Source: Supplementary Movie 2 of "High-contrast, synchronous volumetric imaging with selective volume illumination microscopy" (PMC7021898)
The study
The authors build a light-field microscope, which records a whole volume in one camera snapshot, and light only a chosen slab of the sample (SVIM) instead of all of it (wide-field LFM). They test it on living squid and zebrafish larvae.

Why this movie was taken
It belongs to the test on fluid flow around the light organ of a juvenile Hawaiian bobtail squid, Euprymna scolopes. The anaesthetised hatchling, its mantle cut open to expose the light organ, is held in agarose, with the gel around the organ removed. Its symbiont Vibrio fischeri, expressing GFP, is in the seawater; no label in the squid is mentioned. Left: wide-field LFM. Right: SVIM, with a slab about 100 µm deep lit. The printed clock runs from 0 to 4.900 s; the paper gives 20 volumes per second and a volume of about 600 × 600 × 100 µm. The movie has no caption of its own, so the scale bar length and whether the views are raw or reconstructed are unsure.

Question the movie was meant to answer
What can be seen of the bacteria and their movement around the light organ under each kind of illumination?

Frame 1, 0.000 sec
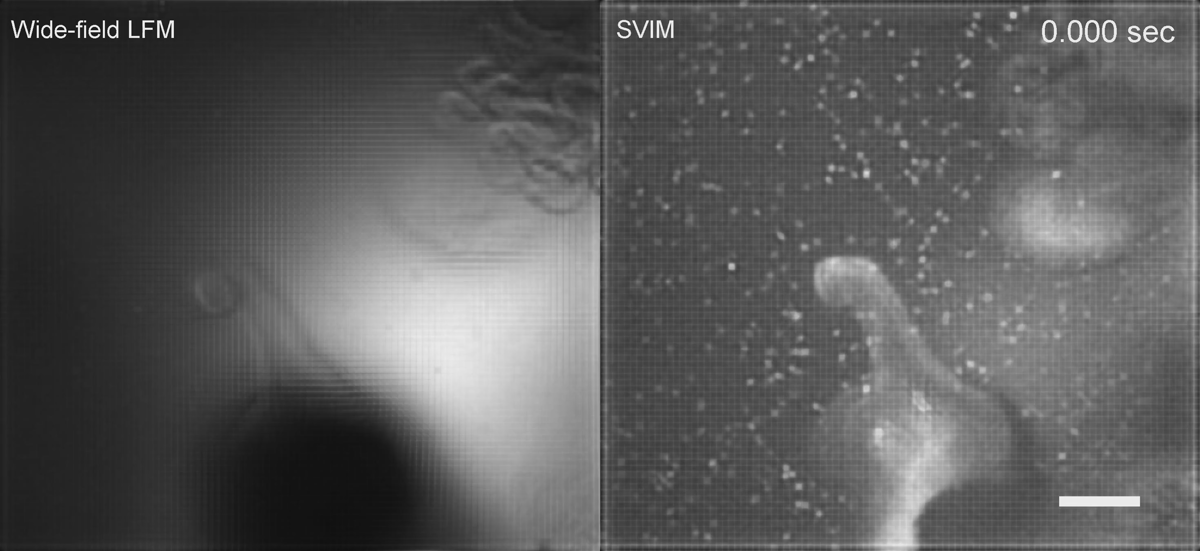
The juvenile squid's light organ recruits its luminous partner, *Vibrio fischeri*, from seawater using ciliated epithelial appendages. Earlier work shows that their long cilia beat in coordinated waves, drawing water in and steering bacteria-sized particles toward a sheltered zone, where shorter cilia mix the fluid. There the bacteria can gather in mucus before swimming through pores into the crypts. In life, mantle ventilation supplies the water; in this anaesthetised, opened animal, ciliary pumping should be the main driver. The experiment uses GFP-expressing bacteria as both symbionts and flow tracers.

At the start, one appendage, with a curved, blunt tip and a broader base, extends into the seawater, visible probably through autofluorescence, since no squid label is mentioned. *V. fischeri* surround it as scattered points, with no dense aggregate on its free arm; the points give positions, not cell shapes, and some may be small clusters. Bright spots near the base could be bacteria or tissue. The dark mass below is perhaps the pigmented ink sac. Under wide-field illumination, light from tissue outside the slab swamps the bacteria, so their apparent absence there is not biological. Individual cilia are not resolved, and a single frame cannot show whether they are driving flow.

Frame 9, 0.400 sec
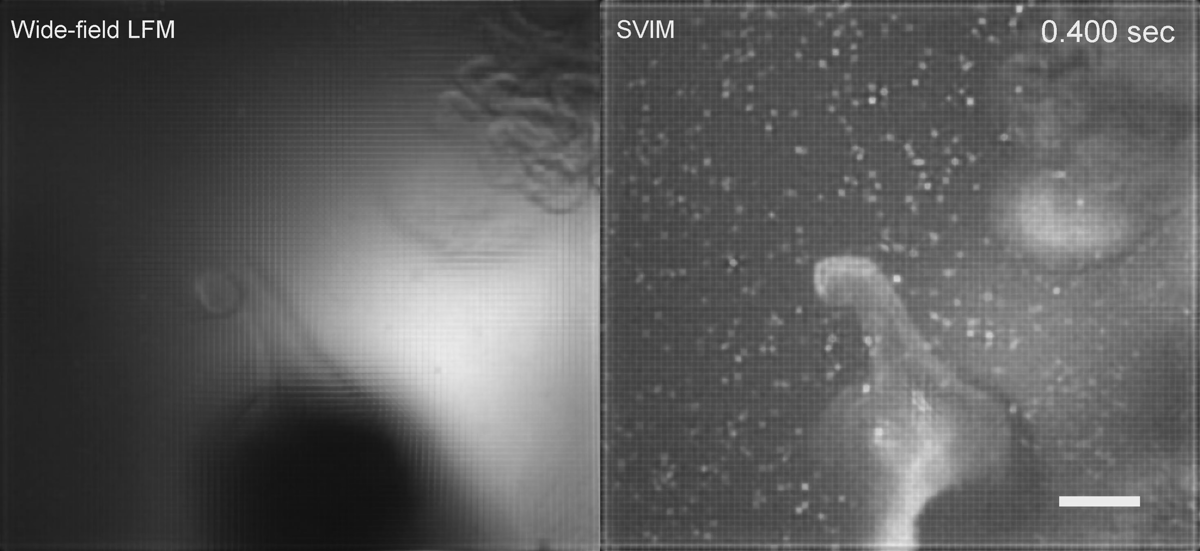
The water around the appendage is moving unevenly, with *V. fischeri* displaced fastest along the outer flank near its base, at roughly 80-100 µm/s if the field is 600 µm wide. Bright cells there shift or vanish within 0.15 s and short streaks appear. Just beyond the tip many cells drift at only 20-40 µm/s, but much farther out on the curved side cells stream at about 55 µm/s back toward the water above the shoulder, so the slow water is probably the middle of a large eddy. The arm stays in place, so bending cannot explain this. Beating cilia are the likely driver: each stroke drags on nearby water, and in earlier work they raise vortices beside the organ (PMC9632347). Cells may also swim or leave the lit slab.

One cell reaches the outer side just below the curved tip and barely moves for the last 0.15 s, probably slowed or briefly held near the epithelium; this is too short to show attachment. The bright spots at the base stay fixed, so they are probably tissue or already attached bacteria.

Wide-field illumination still reveals no trackable bacteria. Its arm, however, jerks about 5 µm toward the convex side at 0.1-0.2 s while the SVIM arm is still, so the two views were not recorded at the same moment.

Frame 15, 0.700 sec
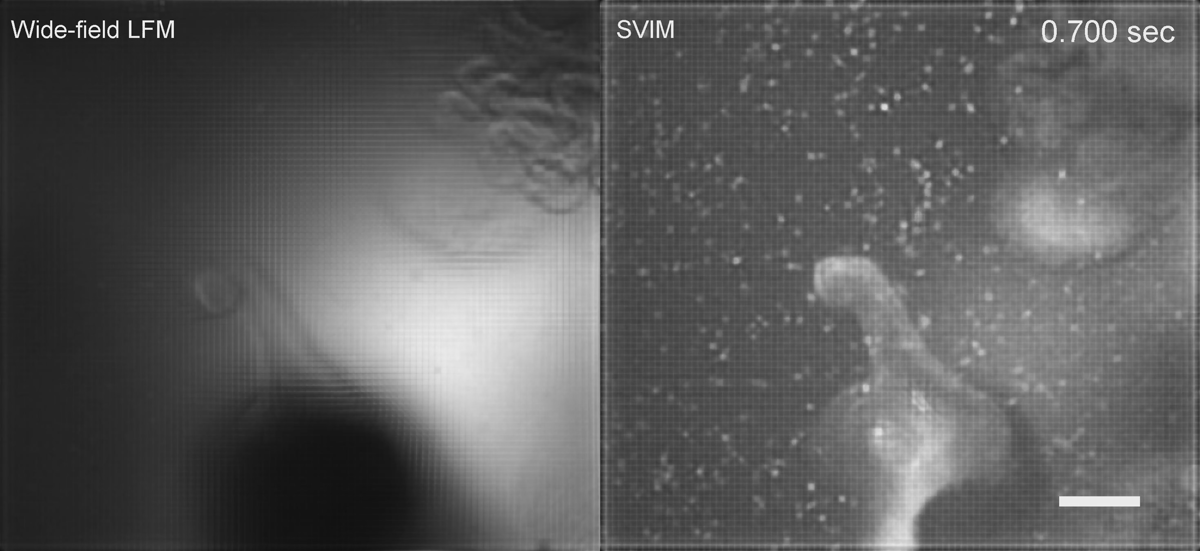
The water is now carrying *V. fischeri* toward the appendage, and neighbouring cells travel together, which suggests bulk flow more than individual swimming. Beyond the tip, several cells string into a loose file whose leading end advances toward the curved arm. On the outer flank, most cells run nearly straight in at the arm with a slight slant toward its base, at about 90-130 µm/s if the field width is as stated, and some appear as short parallel streaks along the direction of travel. These streaks shift with the group, so they are moving bacteria, not cilia. In earlier studies, long cilia drew water inward in this way; here the cilia remain unseen, so their role is inferred.

The cell that paused beside the tip was probably not captured: what looks like the same cell lingers, streaks inward over the arm's outline, then fades. It may have passed above or below the tissue, since overlap does not prove contact. The base spots remain fixed, and no aggregate has formed on the arm.

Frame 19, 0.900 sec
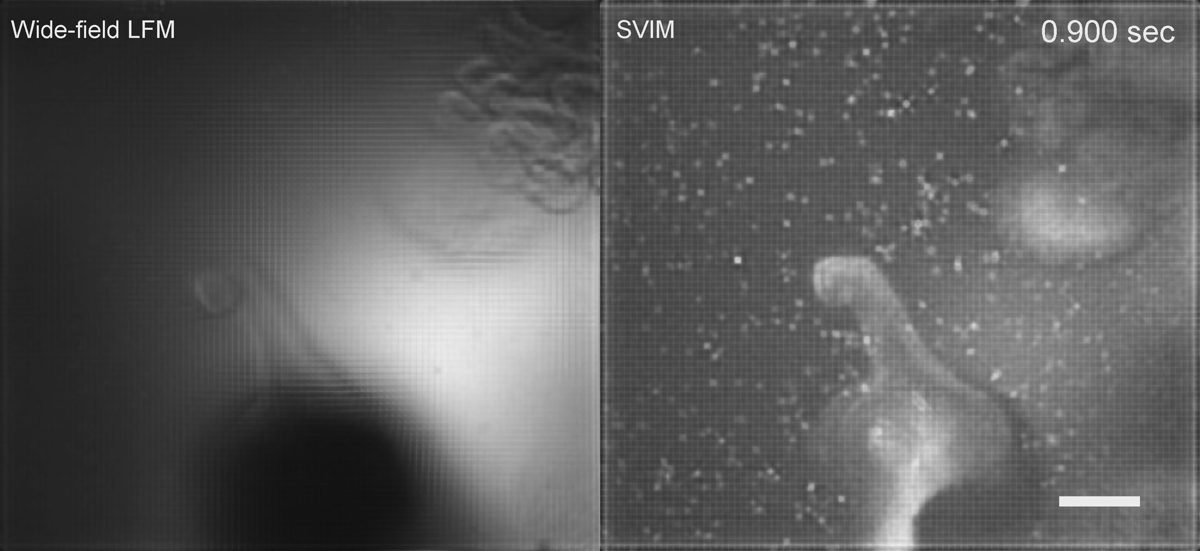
The water flow first seems to split where it meets the appendage, then slows sharply. The front of the loose file of *V. fischeri* stops closing on the arm and slides sideways along its shoulder toward the curved tip. Incoming water must turn along a solid surface, and beating cilia could add a sideways push, though none are seen. On the outer flank, cells run in toward the base at about 70-85 µm/s until 0.8 s, but by 0.85-0.9 s they have dropped to some 20-40 µm/s. Just then the arm recoils by about 2 µm toward its hollow side. The far eddy beyond the tip keeps its speed, so the whole bath has not stopped; something close to the animal, a body movement or a lapse in ciliary drive, probably checks the current.

In the hollow beneath the curved tip, several *V. fischeri* appear beside the epithelium over 0.1 to 0.2 s and form a short row. Two points along that edge hold their positions until the recoil, so they may be bacteria held in mucus, cells in nearly still water, or tissue. So few cells over so short a time do not show the aggregation that precedes colonization.

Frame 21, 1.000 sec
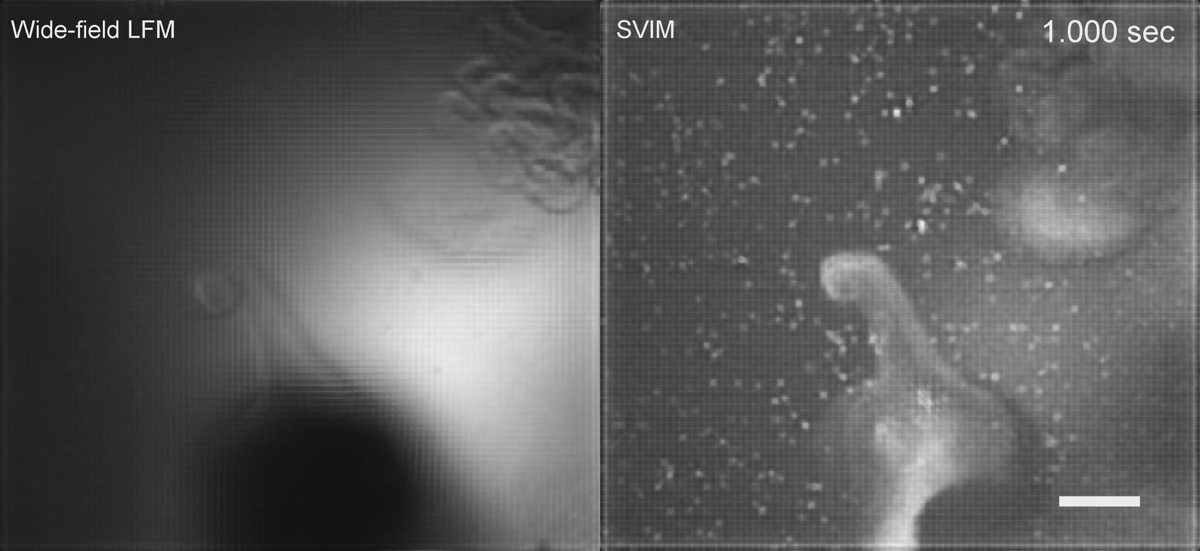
The appendage jerks, and the current around it almost stalls. Over 0.1 s its curved tip swings about 9 µm toward its convex side, with the base moving roughly half as far. On the outer flank, *V. fischeri* that had been approaching at about 80-100 µm/s slow to a median near 20-35 µm/s, the pair above the shoulder almost stops, and outflow from the hollow drops to roughly half. Farther out, the eddy beyond the tip keeps its pace.

The distant tissue shifts too, by about 3-4 µm but along the arm's length instead of sideways. A pulse shared by several organs, such as a heartbeat, a ventilatory twitch or a pull from deeper muscle, fits this better than a bend confined to the arm; ciliary beating alone is unlikely to move so much tissue. The swing runs against the incoming water and could hold it back, but the slowing began just before the swing, so displaced water or a brief ciliary arrest are also possible.

In the hollow, the short row of bacteria breaks up and some cells reappear as an oblique streak, so they were still free. The bright points on the hollow's edge shift with the arm, making tissue or attached bacteria more likely than cells in still water.

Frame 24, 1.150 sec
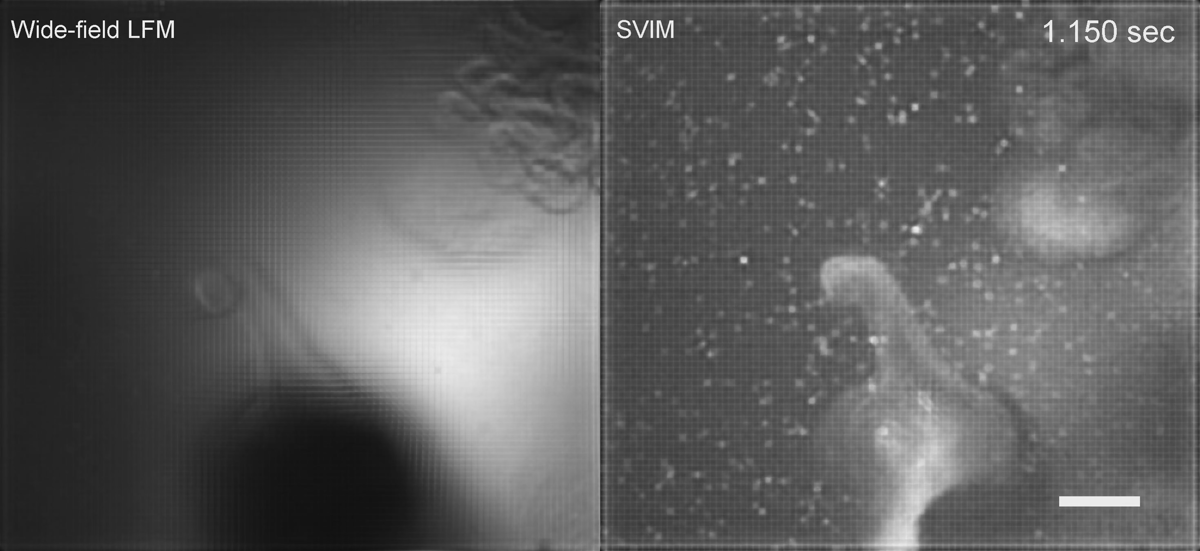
The appendage reaches the end of its swing and begins to ease back, while the current recovers. The tip peaks about 8 µm toward the convex side at 1.05 s, when its rounded underside briefly looks like a thin hooked rim, then returns by about 2 µm; the base follows less. The change in outline may mean a slight roll, or bacteria passing beside the rim. A fast throw followed by a slow return suggests a brief pull and elastic recovery, from muscle, heart or mantle.

*V. fischeri* on the outer flank, nearly halted moments ago, are back at around 90-110 µm/s by 1.05-1.1 s, although individual cells range from 50 to 180 µm/s. The current thus regains its former speed while the arm is still displaced, so it does not depend on the arm's resting position, and ciliary pumping remains its likely source. The bright cell beyond the shoulder creeps closer, while the pair there fades, probably leaving that depth.

In the hollow, the oblique streak moves away from the arm. The hollow's edge points stay with the tissue, so attachment remains possible, but the free cells nearby are not accumulating.

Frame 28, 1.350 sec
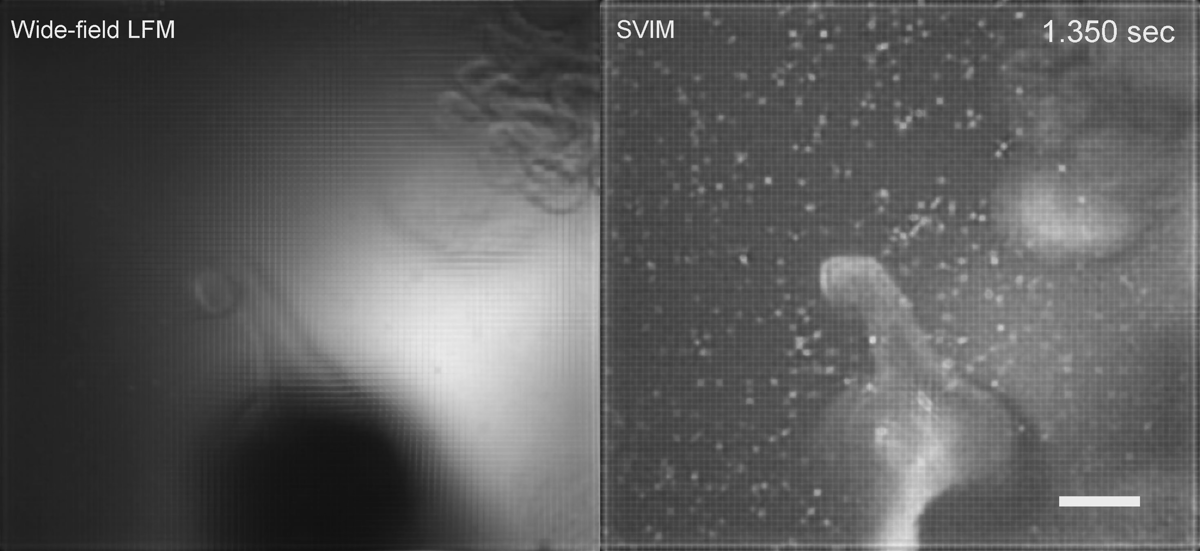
The current now runs the same way on both sides of the appendage: water arrives along the outer flank and leaves from the hollow, as if crossing the arm from its convex to its concave side. A small group of *V. fischeri* in the hollow moves away from the arm as a loose unit, at a steady rate near 100 µm/s if the field width is as stated, and cells on the outer flank come in at about the same speed. Their shared, even movement fits bulk flow better than separate swimming. The arm meanwhile only creeps back toward its resting place, by less than 2 µm in 0.2 s, far too slowly for displaced water to sustain this; ciliary pumping is the likelier driver, though the cilia remain unseen.

One cell farther out barely moves for most of the interval, as expected if the drive comes from the epithelium. Beyond the shoulder, the bright cell creeps closer, dims and merges into an oblique file. Whether inflow and outflow connect above or below the arm is unknown.

The tip's underside looks rounded again once the streak beneath it clears. The hollow's edge points stay with the arm, with no gathering around them.

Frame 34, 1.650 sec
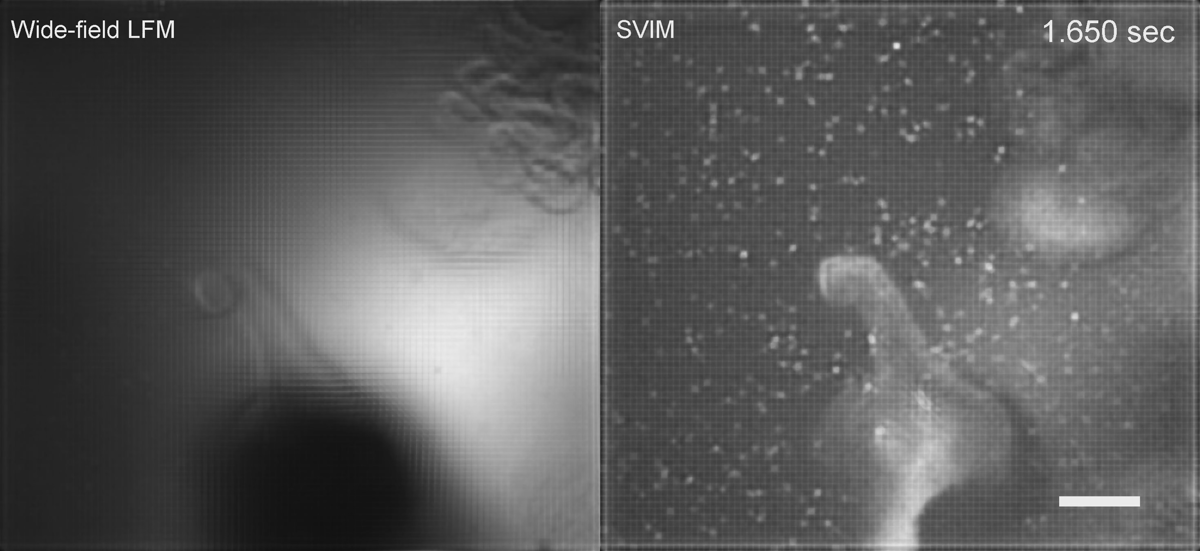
The appendage keeps easing back toward its resting position, its tip by about 2.5 µm in 0.3 s, while *V. fischeri* follow the same routes around it as before. On the outer flank, successive short rows of cells converge on the base along nearly the same slanting line, near 100 µm/s. A passing twitch would not sustain this, so it strengthens the case for steady ciliary pumping, with the cilia still unseen. The group in the hollow keeps drifting away from the arm, at perhaps 70 µm/s, somewhat slower than before, as expected if the push weakens with distance.

Beyond the shoulder, the oblique file of bacteria holds together for about 0.1 s, then loosens into a scattered cloud. Neighbouring cells probably entered water moving at different speeds or depths near the arm, where streams part. Off the curved side of the tip, several cells barely change place: they lie in the still core of an eddy, around which other cells circle back toward the shoulder. Some water may therefore pass the arm more than once, although no cell is followed around the whole loop.

The bright spot on the hollow's edge stays with the arm while free cells pass, and no cluster builds around it.

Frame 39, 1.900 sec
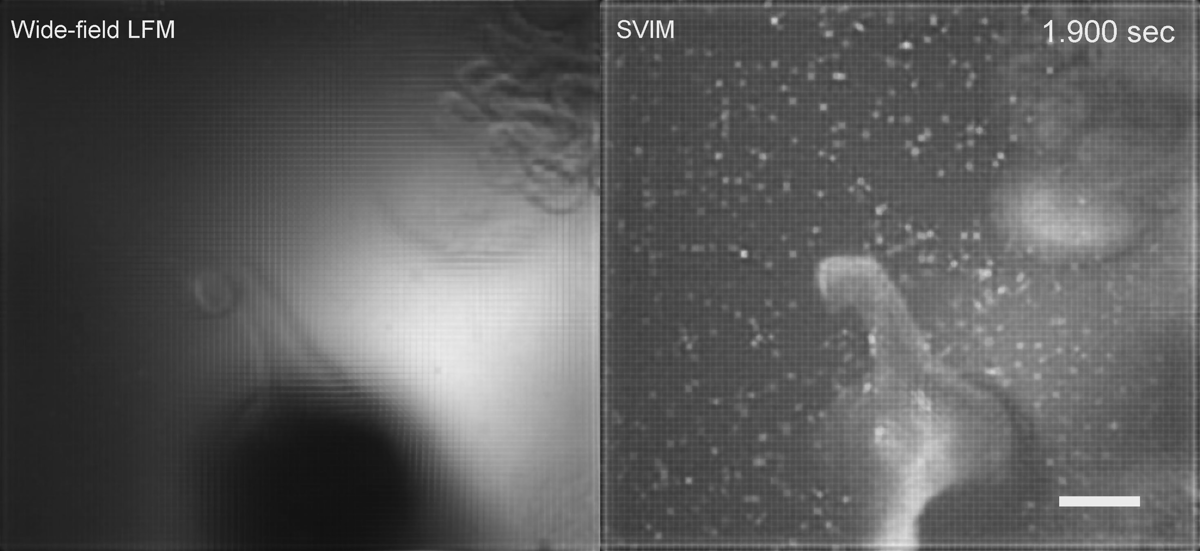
The flow keeps renewing the water around the appendage, so *V. fischeri* pass through its neighbourhood without collecting there. Beyond the shoulder, the scattered cloud thins over 0.25 s, with no pile-up on the arm; its cells were probably swept along the outer flank or out of the lit slab. One bright point within it, possibly two neighbouring cells, nearly holds its place for the last 0.15 s, and another well beyond the tip stays put throughout. Quiet water therefore lies close to moving water.

Farther down the outer flank, a loose group becomes more prominent as faint streaks continue near the base. Supply seems patchy, perhaps simply because the cells are unevenly spread in the seawater. A bright point at the junction of arm and base vanishes within 0.05 s, so it gives no sign of capture.

The hollow also empties, with only brief, isolated cells near its edge, while the fixed edge points remain. The arm shows no clear movement, so ciliary pumping remains the likely driver, and still no aggregate forms.

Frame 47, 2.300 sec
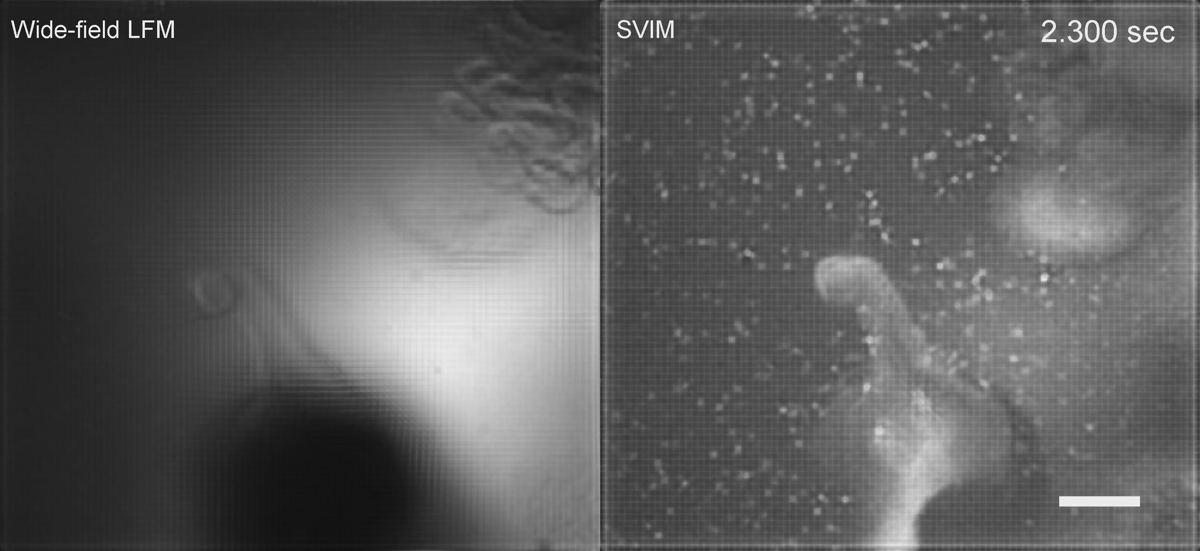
The flow is still delivering *V. fischeri* to the outer side of the appendage, where two supply routes now run at different speeds. Beyond the shoulder, scattered cells draw into a loose file that creeps toward the arm at about 35 µm/s, and a single cell beside it closes in at nearer 50 µm/s. At the base, a bright point slides inward at perhaps 100 µm/s, and by the end several short parallel streaks crowd the junction of arm and base. The stronger movement close to the epithelium again fits ciliary pumping, with the cilia unseen; the streaks mark passing cells, not yet an aggregate.

Farther out on this flank, a small group brightens for about 0.1 s and dims, probably by changing depth, while one cell there barely moves. The hollow remains sparse, and its edge points persist but weaken.

The arm completes its slow return, covering the last 2 µm or so, and is back where it began by 2.3 s, about 1.25 s after the peak of its swing. The rounder look of the tip's underside goes with this recovery and need not mean a new movement.

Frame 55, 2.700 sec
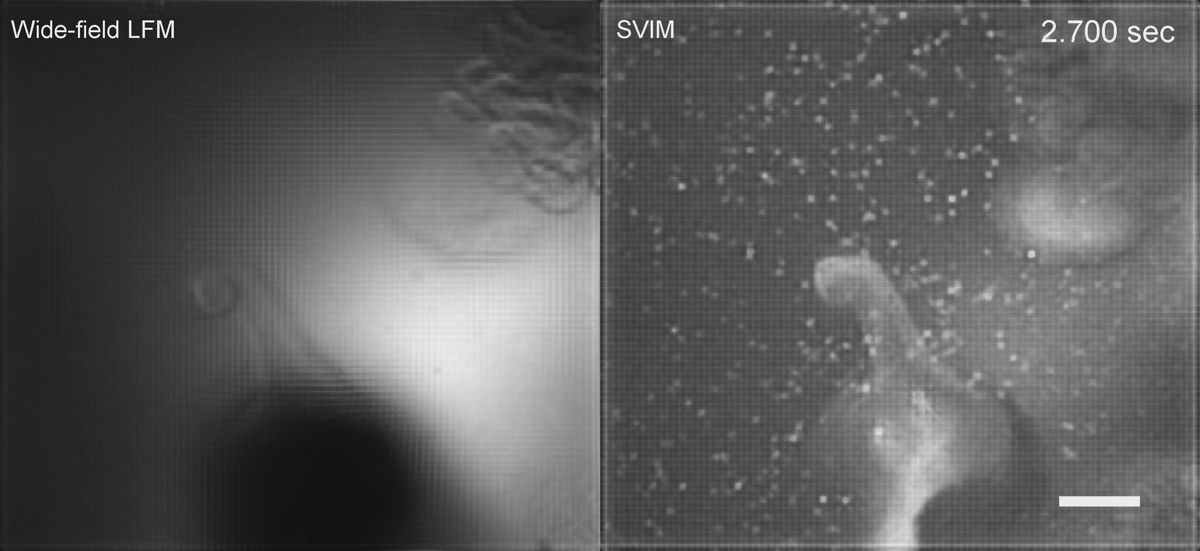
The flow brings *V. fischeri* up to the appendage's surface but still leaves no lasting cluster. The loose file beyond the shoulder keeps advancing, and its leading point, possibly several overlapping cells, reaches the arm's outline at the very end. It travels roughly 30 µm in 0.4 s, apparently fastest near the tissue, as ciliary pumping would predict. Contact is unproven, since the cell could lie above or below the arm.

The streaks crowding the outer junction thin within about 0.15 s, and a fresh set gathers there by the end. These are passing bacteria renewed by the current, not the start of an aggregate. Farther out, near the distant tissue, one cell brightens and holds its place for about 0.15 s, so quiet water persists close by.

The hollow refills with short oblique streaks, while its two edge points stay fixed, favouring tissue or attached cells. The tip's underside becomes hooked again without lasting displacement of the arm, so a small reversible tilt or passing bacteria remain possible.

